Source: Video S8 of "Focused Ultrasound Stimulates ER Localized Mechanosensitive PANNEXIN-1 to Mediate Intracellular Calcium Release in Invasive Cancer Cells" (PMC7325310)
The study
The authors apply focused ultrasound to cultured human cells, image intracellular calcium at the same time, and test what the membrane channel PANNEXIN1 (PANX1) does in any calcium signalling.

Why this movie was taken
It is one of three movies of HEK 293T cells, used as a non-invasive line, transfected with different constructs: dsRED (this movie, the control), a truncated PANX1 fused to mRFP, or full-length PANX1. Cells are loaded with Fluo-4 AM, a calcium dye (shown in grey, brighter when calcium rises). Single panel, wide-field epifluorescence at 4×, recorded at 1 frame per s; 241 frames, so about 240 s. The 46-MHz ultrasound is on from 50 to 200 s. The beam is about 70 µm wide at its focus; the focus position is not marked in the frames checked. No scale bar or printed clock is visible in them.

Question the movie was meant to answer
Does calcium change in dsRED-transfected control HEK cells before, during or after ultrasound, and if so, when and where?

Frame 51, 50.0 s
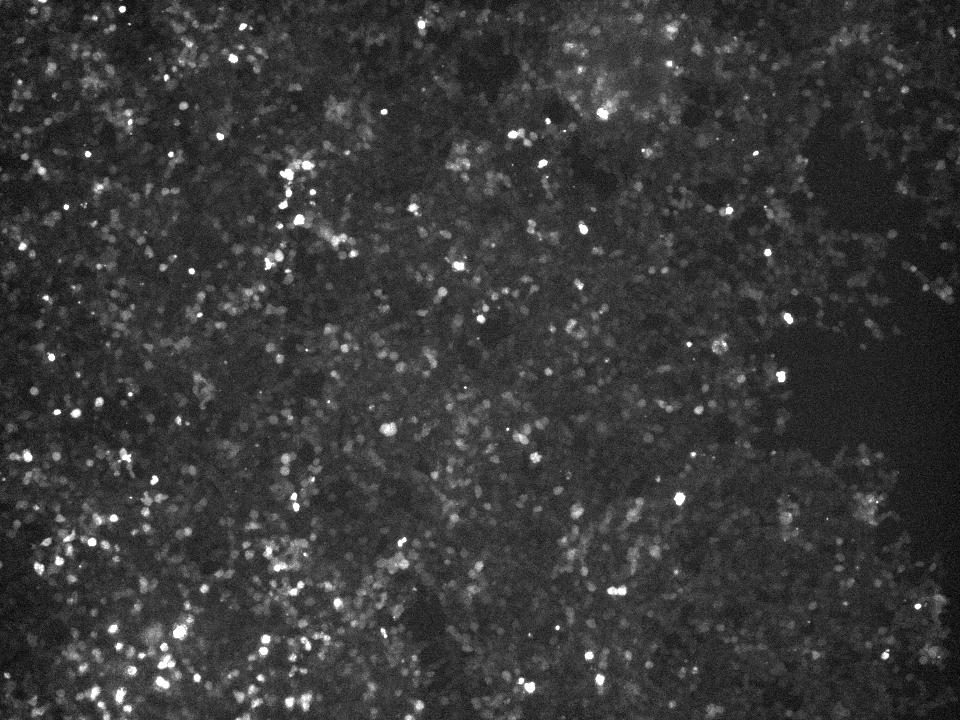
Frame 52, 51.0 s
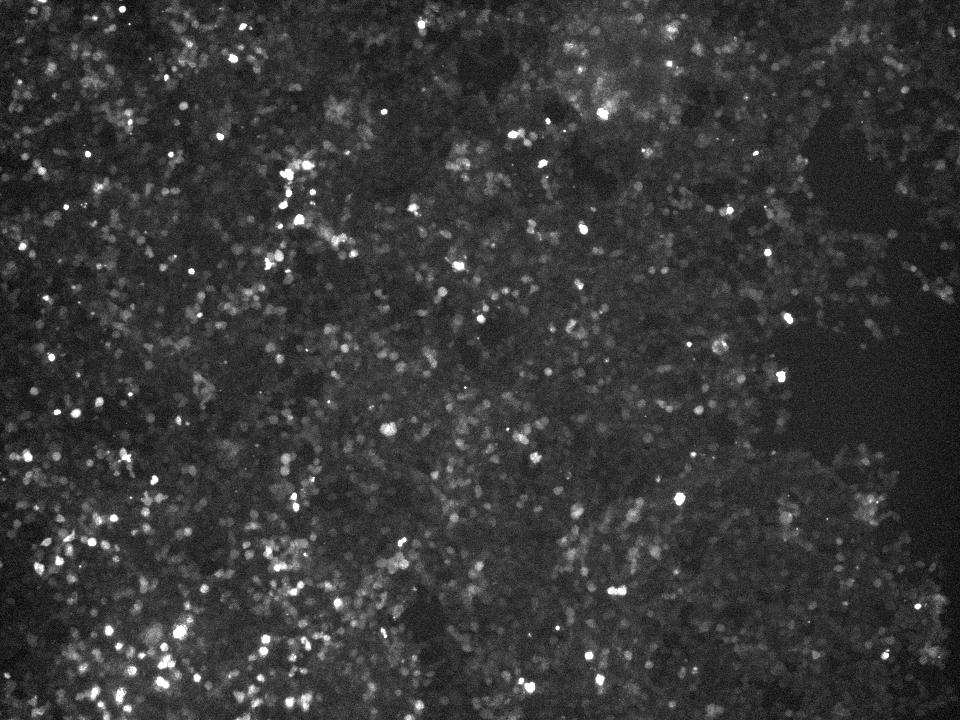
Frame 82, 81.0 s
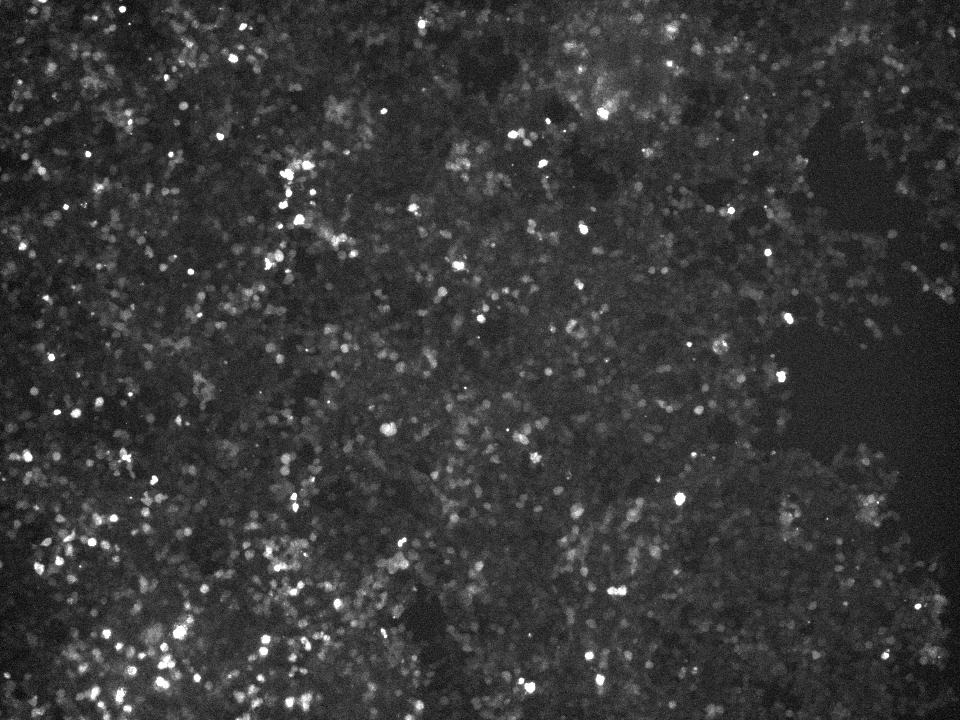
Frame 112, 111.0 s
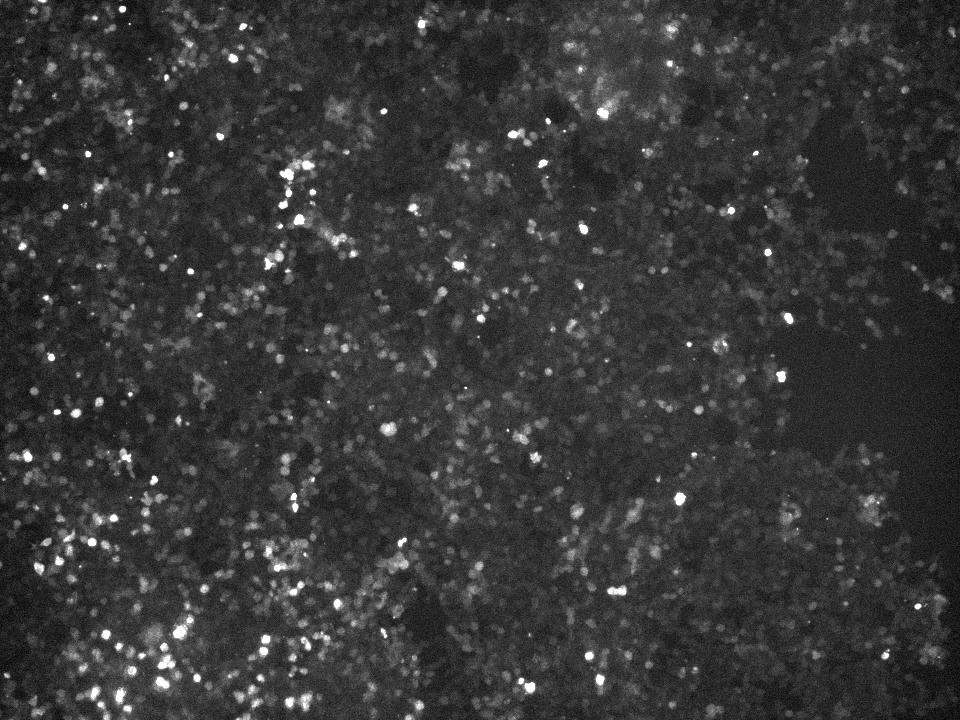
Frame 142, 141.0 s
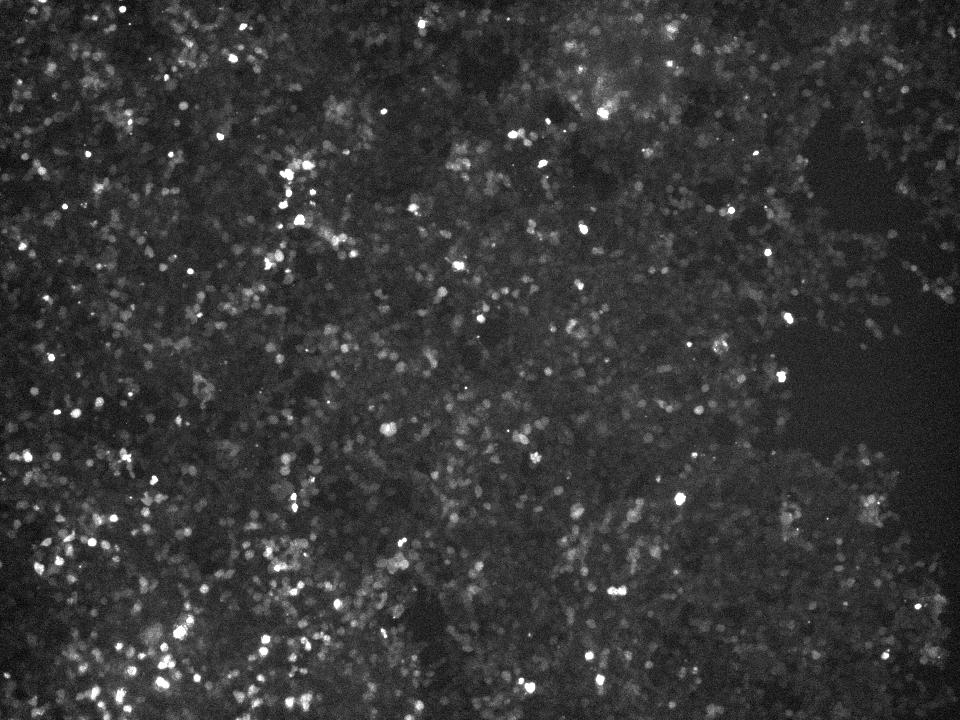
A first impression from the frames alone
Delayed burst of single-cell calcium transients in control cells, thinning out while ultrasound continues. Frames: flow displaces loose cells at once at 50 s, but no cell clearly brightens until about 72 s. About 13 scattered transients then fall between about 80 and 140 s, and few new cells fire from 140 to 200 s although the beam is still on. Established: direct mechanical gating takes milliseconds to about a second, while IP3 build-up, ATP accumulation, warming or cumulative strain can take tens of seconds. Receptors and channels can desensitise, and stores can run down. Inference: the control cells may have a slow, adapting, low-probability response that does not need added PANX1. Caution: the 80-140 s window was chosen after seeing the events. Counted over the whole 150 s of ultrasound, the excess over the two baseline events is weak, so chance clustering remains possible.

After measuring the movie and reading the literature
Control cells flicker sparsely; delayed burst not established
A few scattered control cells flash with calcium, more of them 30-90 s into the ultrasound than later, but they flash at about the same overall rate with the beam off, the clump is of borderline significance, and a second control dish does not show it thinning out, so spontaneous flicker is the simplest account and a weak response is not excluded.

What is not tested comes first: there is no sham dish, no blocker, no marked focus, and only one other HEK control movie. Cause cannot be decided here.

Seen in this one movie: 35 calcium-like transients at 32 sites, with 7 before ultrasound, 4 at 50-80 s, 14 at 80-140 s, 5 at 140-200 s and 5 after (crops). The first reader's count in the middle window is right, and the thinning is visible. The baseline was under-counted, 7 instead of 2, and this matters: 23 events in 150 s of ultrasound against 12 in 91 s without give a rate ratio of 1.16 (CI 0.56-2.56). Injected transients were recovered equally in all epochs, so the brightness fall at 50 s does not explain the pattern.

Is the clump more than chance? The answers straddle the line. Allowing for the choice of window, p is 0.16 over the movie and 0.085 within the stimulus. It falls to 0.038 for the ten largest events and to 0.03 when each cell counts once within the stimulus. Several tests were run, so I do not treat these as proof.

Does it repeat? In Video_2, inspected in the same way, the epochs hold 2, 1, 6, 11 and 1 events. The thinning is not there; pooled, 20 and 16 events fall in the two 60 s windows. However, Video_2 has more events with the beam on, 18 against 3 (p=0.025), from only 12 cells. This speaks against purely spontaneous activity and keeps a weak response alive. The PANX1 movies respond in a similar late window but crowd towards the centre (p=2e-7 and 4e-16), which the control does only marginally, p=0.04 or 0.087.

The source paper plots such events: Figure 4D shows about 15 dots for dsRED cells in the stimulus, 11 at about 97-136 s. It may be the same recording (p=0.006, but 0.125 with free centre), so it is no replicate. The text says control cells do not respond; Figure S2 notes spontaneous background. Figure 7G measures ATP release in dsRED cells but names no ultrasound. The nearest independent paper opened, PMC7804118, finds about 5% of Piezo1-knockout HEK cells responding to ultrasound shear.

Verdict: real, sparse events, already plotted. Spontaneous flicker is favoured, about 65%. A weak response cannot be excluded, and adaptation is seen in one dish of two.

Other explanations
1. A weak, slow response to ultrasound in control cells, adapting or not (about 23%). For: the tests just listed, and timing overlapping the PANX1 movies (automatic counts at 80-140 s: 91 in Video_10, 17 in Video_9). Against: no overall excess in this movie; Video_2 events come later, not earlier (80-140 v 140-200 s differs between the two movies, Fisher p=0.042), so adaptation in particular is not supported. Untested: cause (Piezo1, ATP, warming, strain).
2. Flow or debris disturbing cells (about 8%). For: debris shifts at 50 and 200 s and a bright object drifts near 102,640 at 91-123 s. Against: counted events stay within 4.5 px with smooth rise and decay. Flow could still stimulate cells, which overlaps with rival 1.
3. Detection bias at the 50 s brightness step (about 4%). Against: flat recovery of injected events.

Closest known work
PMC7325310 (source, opened): plots the sparse dsRED responses and notes spontaneous background; does not test timing.
PMC7804118 (opened, keyword passages): nearest independent result. HEK293T Piezo1-knockout cells respond at about 5% under 33-MHz ultrasound shear at the 20-ms pulse length, so rare responses of HEK cells without the transgene are known. Different platform; no delayed, thinning time course in the passages read.
PMC5545605 (opened, keyword passages): same instrument; weakly invasive lines classed as non-responding; calcium wave in invasive cells starts 5-25 s after onset, second messenger proposed. Different cell lines.
Left as new: only the possible delay and thinning in control HEK cells, which is not established.

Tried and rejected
Two early detectors gave false events at the 50 and 200 s steps; replaced by separate baselines per epoch. Radial flow fit gave no trustworthy focus here, so image centre is assumed. Loose matching to Figure 4D was at chance. High-pass SD at the centre was too coarse to be informative here. My first draft used automatic, uninspected Video_2 counts and did not use first events per cell; both were added and weakened the case for pure chance. Video 9 and 10 counts remain automatic. Videos 1 and 3-6 not opened.

